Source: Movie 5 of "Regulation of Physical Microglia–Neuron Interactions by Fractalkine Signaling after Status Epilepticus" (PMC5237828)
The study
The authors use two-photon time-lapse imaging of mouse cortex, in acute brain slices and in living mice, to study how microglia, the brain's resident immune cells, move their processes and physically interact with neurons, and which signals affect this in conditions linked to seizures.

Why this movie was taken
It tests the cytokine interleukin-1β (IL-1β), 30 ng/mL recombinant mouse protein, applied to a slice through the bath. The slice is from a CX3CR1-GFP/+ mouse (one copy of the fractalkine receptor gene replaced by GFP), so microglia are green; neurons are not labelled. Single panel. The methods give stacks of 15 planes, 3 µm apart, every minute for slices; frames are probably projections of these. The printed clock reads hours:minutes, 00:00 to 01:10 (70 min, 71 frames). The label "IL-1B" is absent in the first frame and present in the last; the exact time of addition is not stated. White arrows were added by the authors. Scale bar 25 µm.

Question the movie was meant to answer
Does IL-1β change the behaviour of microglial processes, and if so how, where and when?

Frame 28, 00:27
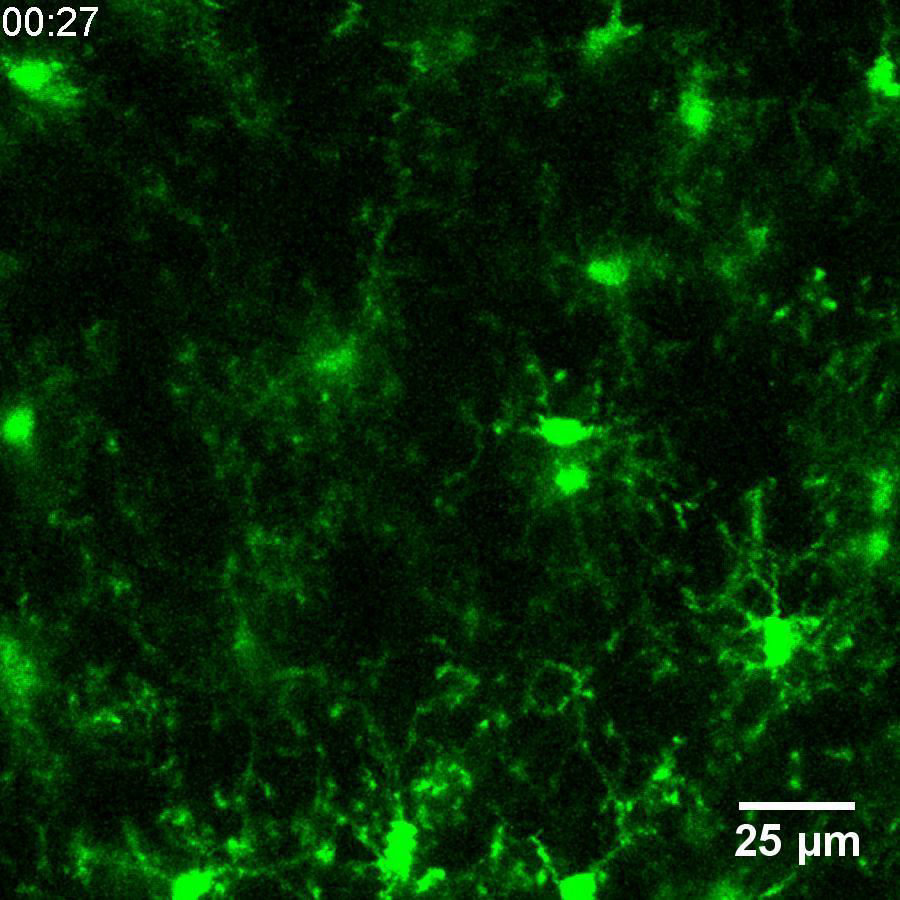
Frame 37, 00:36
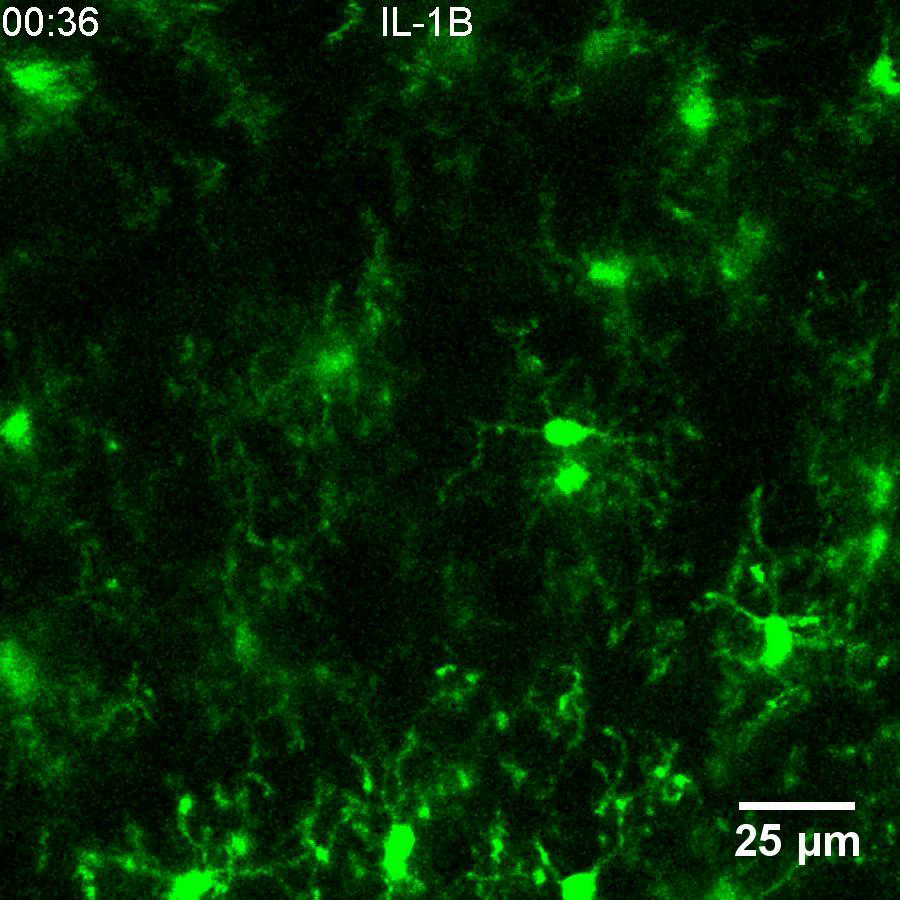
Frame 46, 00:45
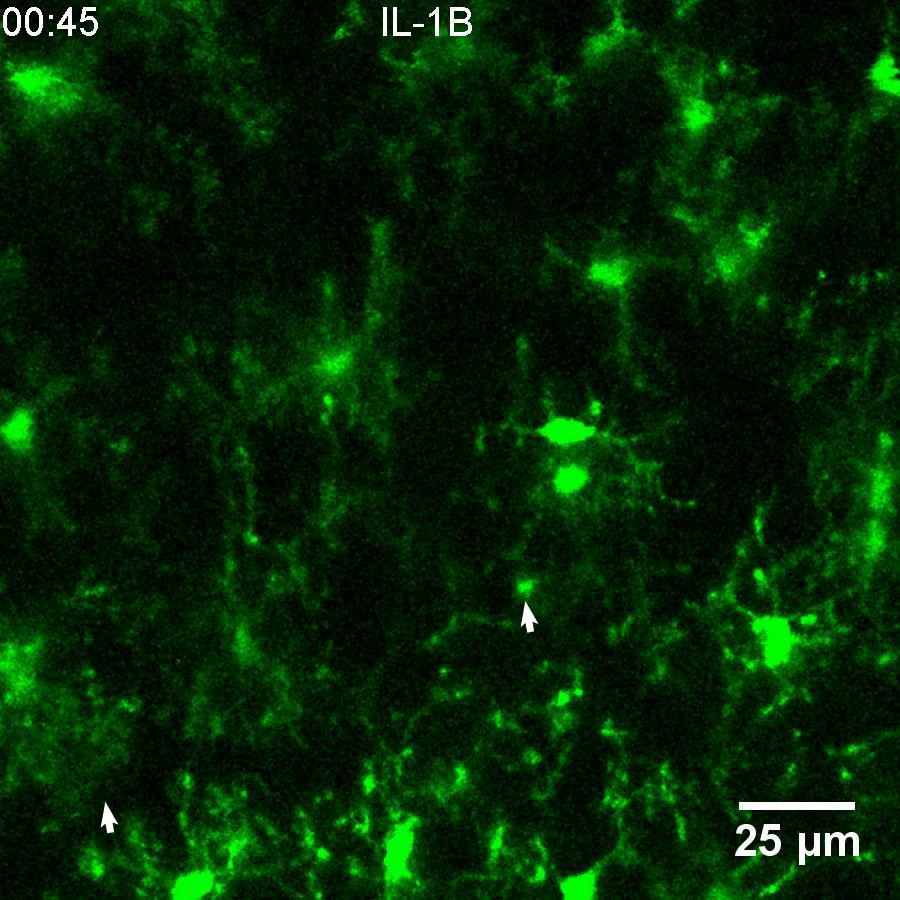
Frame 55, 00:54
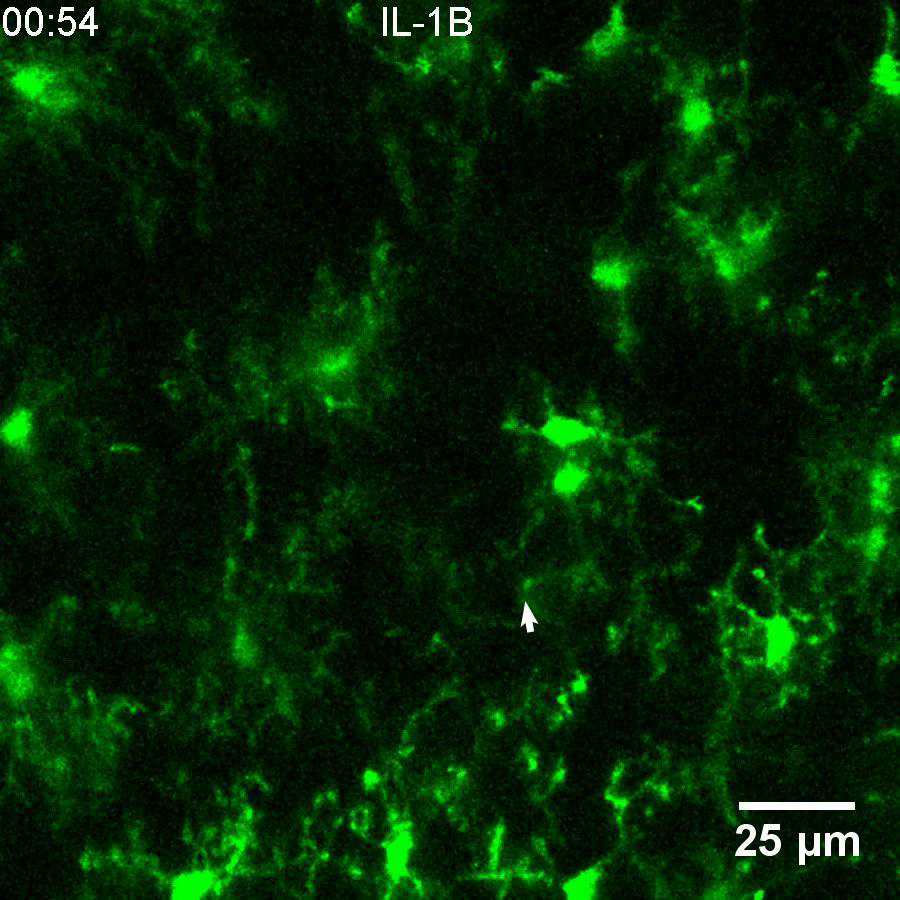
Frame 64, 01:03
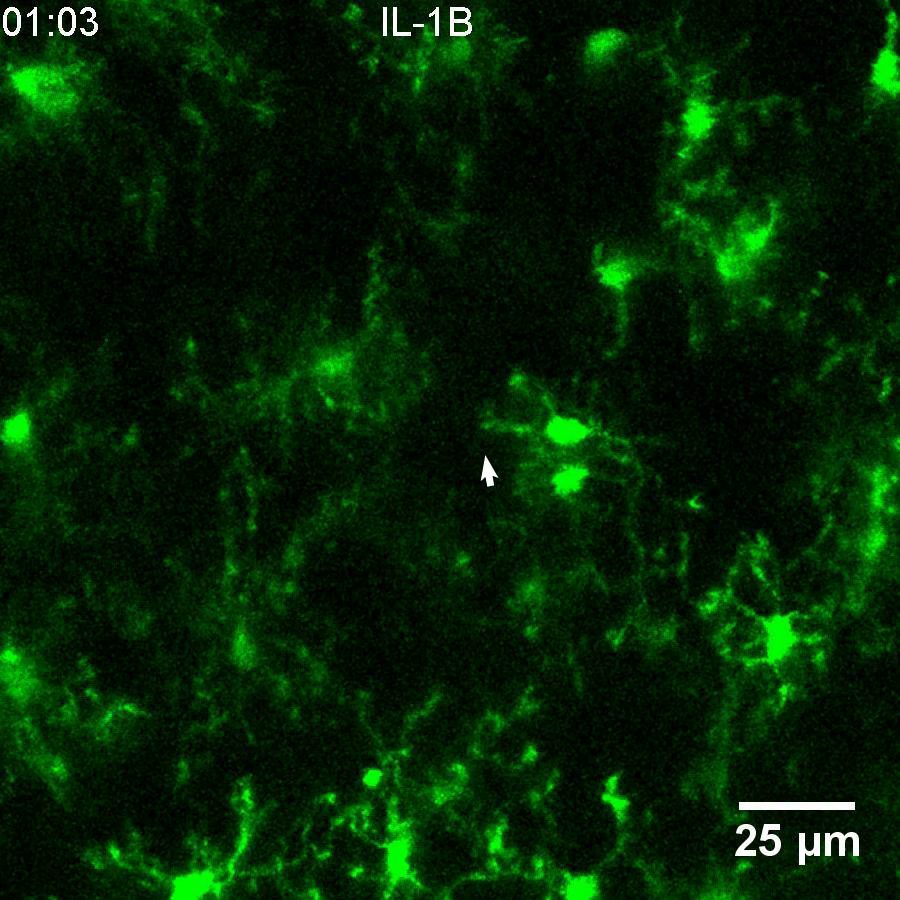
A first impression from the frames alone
First focal gathering of microglial processes, about 8 min after the IL-1β label, ending in a compact spot. Seen: fine GFP-filled processes advance away from the central pair (about 2 µm/min in the notes) and condense into a spot a few micrometres across, distinct by 00:42 and bright from 00:44 to 00:53, where the neuropil had been dark. No comparable sweep is evident before the label. Established: microglial processes converge on local purine sources through P2Y12. Inference: bath IL-1β is nearly uniform, so a pinpoint target implies a second, local cue, perhaps ATP from one neuron, dendrite or astrocyte. This is probably the event the authors intended to show.

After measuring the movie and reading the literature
Microglial fibres gather on one spot
In one brain slice, about eight minutes after the IL-1β label appears, fine microglial processes close in on one point within about five minutes; the source paper already describes and counts such events, which also occur, less often, without IL-1β.

What this movie cannot test comes first: there is no vehicle movie, ATP sensor, neuron label or P2Y12 block here, so neither the cause nor the chemical cue of this event is shown. What can be tested is whether processes really gather at one point.

They do, in this one event. The IL-1β label first appears in frame 32. With the authors' arrow masked, the core of the later spot stays dark until frame 40 and then climbs about tenfold by frame 47. Signal 4-6 µm out rises and falls first, then the centre fills; the mean radius of new signal shrinks from 6.5 to 2 µm in five minutes. None of 300 random windows brightened as much. Brightness, position and sharpness of the field, and one nearby soma, stayed steady, which argues against focus drift. The veil of fine processes comes mostly from one side, so a single cell may supply it.

Some results cut the other way. The site held processes early in the movie. A blob detector found more candidates before the label than after (31 and 17), a few of them resembling partial gatherings, though it mostly picks ordinary tips. Of 16 arrowed events in four movies, 10 stood out from random windows and 6 did not, including the second arrow here. Movie 3 shows one more by eye, on a labelled dendrite.

The source paper reports this event type as microglial process convergence and uses this movie as the IL-1β example. Fig. 7 plots about 13 events per 30 min with IL-1β against 6 in control. Fig. 5 shows near loss of seizure and glutamate convergences without P2Y12, and Fig. 9 already proposes local ATP release downstream of IL-1β. I found no P2Y12 test of IL-1β-evoked events in the text and figures read.

Because control slices also show events, about 2.8 would be expected in this small field after the label without IL-1β; three are arrowed. This movie alone therefore does not demonstrate an IL-1β effect, and for this single event causation is near even odds (inference from the paper's rates).

The nearest other paper opened imaged focal ATP events in untreated slices drawing processes to their centre, reduced by P2Y12 block. That makes a local purine cue likely, and also shows IL-1β need not be added. The observation is genuine and already published; the reader's mechanism is the paper's own hypothesis. Nothing new remains beyond a measured time course.

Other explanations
1. Baseline convergence unrelated to IL-1β (about 0.5 for this event). For: control about 6 events/30 min per full field, so about 2.8 expected in this field in 40 min after the label; 3 are arrowed (P of 3 or more 0.53). Against: paper's rate about doubles with IL-1β (13 vs 6); 0 arrows before the label with 2.2 expected (P 0.11), though arrows may be selective and the detector found pre-label candidates.
2. A pre-existing tip moving into the volume in depth (about 0.05). For: single projection; early-movie change in brightness and position; bulb 4 µm away in frames 11-17. Against: rings rise before the core; brightness, sharpness and one soma steady over the event. Two other soma checks were uninformative.
3. One cell, or a single branching process (about 0.3 for one cell). For: front mainly from one side. Against a single tip: a diffuse veil of fine elements in frames 40-42. One cell would still fit the paper's definition, one to four cells.
4. Debris uptake or photodamage (about 0.05). Against: no bright focus beforehand, core 11-16 levels. Target unlabelled, so not excluded.

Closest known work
PMC5237828 (source, opened): same movie and event type, counted, with the same proposed mechanism. Nearest other paper, PMC11208608 (opened): untreated acute slices, about 25 focal ATP events per 10 min in cortex; 72% followed by directed process movement, 27% under P2Y12 block; no IL-1β added. PMC4916329 (opened): processes migrate to swollen, overactive axons via ATP; different trigger and target. Eyo 2014 and 2015 are cited by the source; not found by search and not opened. Left as new: nothing beyond a time course of one already reported event.

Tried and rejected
First spot trace included the white arrow: dropped. Pre/post blob counts: more candidates before the label, but the detector mostly picks ordinary tips, so it neither supports nor refutes a rate change. A check used about twice the correct pixel scale for Movie 4 and its automatic centres jumped to bright neighbours; its Movie 4 numbers and my earlier '2 of 4 movies' are replaced by a check. In a check, 6 of 16 arrowed events fell outside the top 5% of random windows: 1 of 3 here, 1 of 5 Movie 1, 1 of 3 Movie 2, 3 of 5 Movie 4. My earlier statement that neighbouring somata do not change was unmeasured; now shown for one soma only. My earlier statement that IL-1ra blocks the IL-1β effect is corrected: Fig. 7 tests IL-1ra on CX3CL1 and glutamate MPCs.

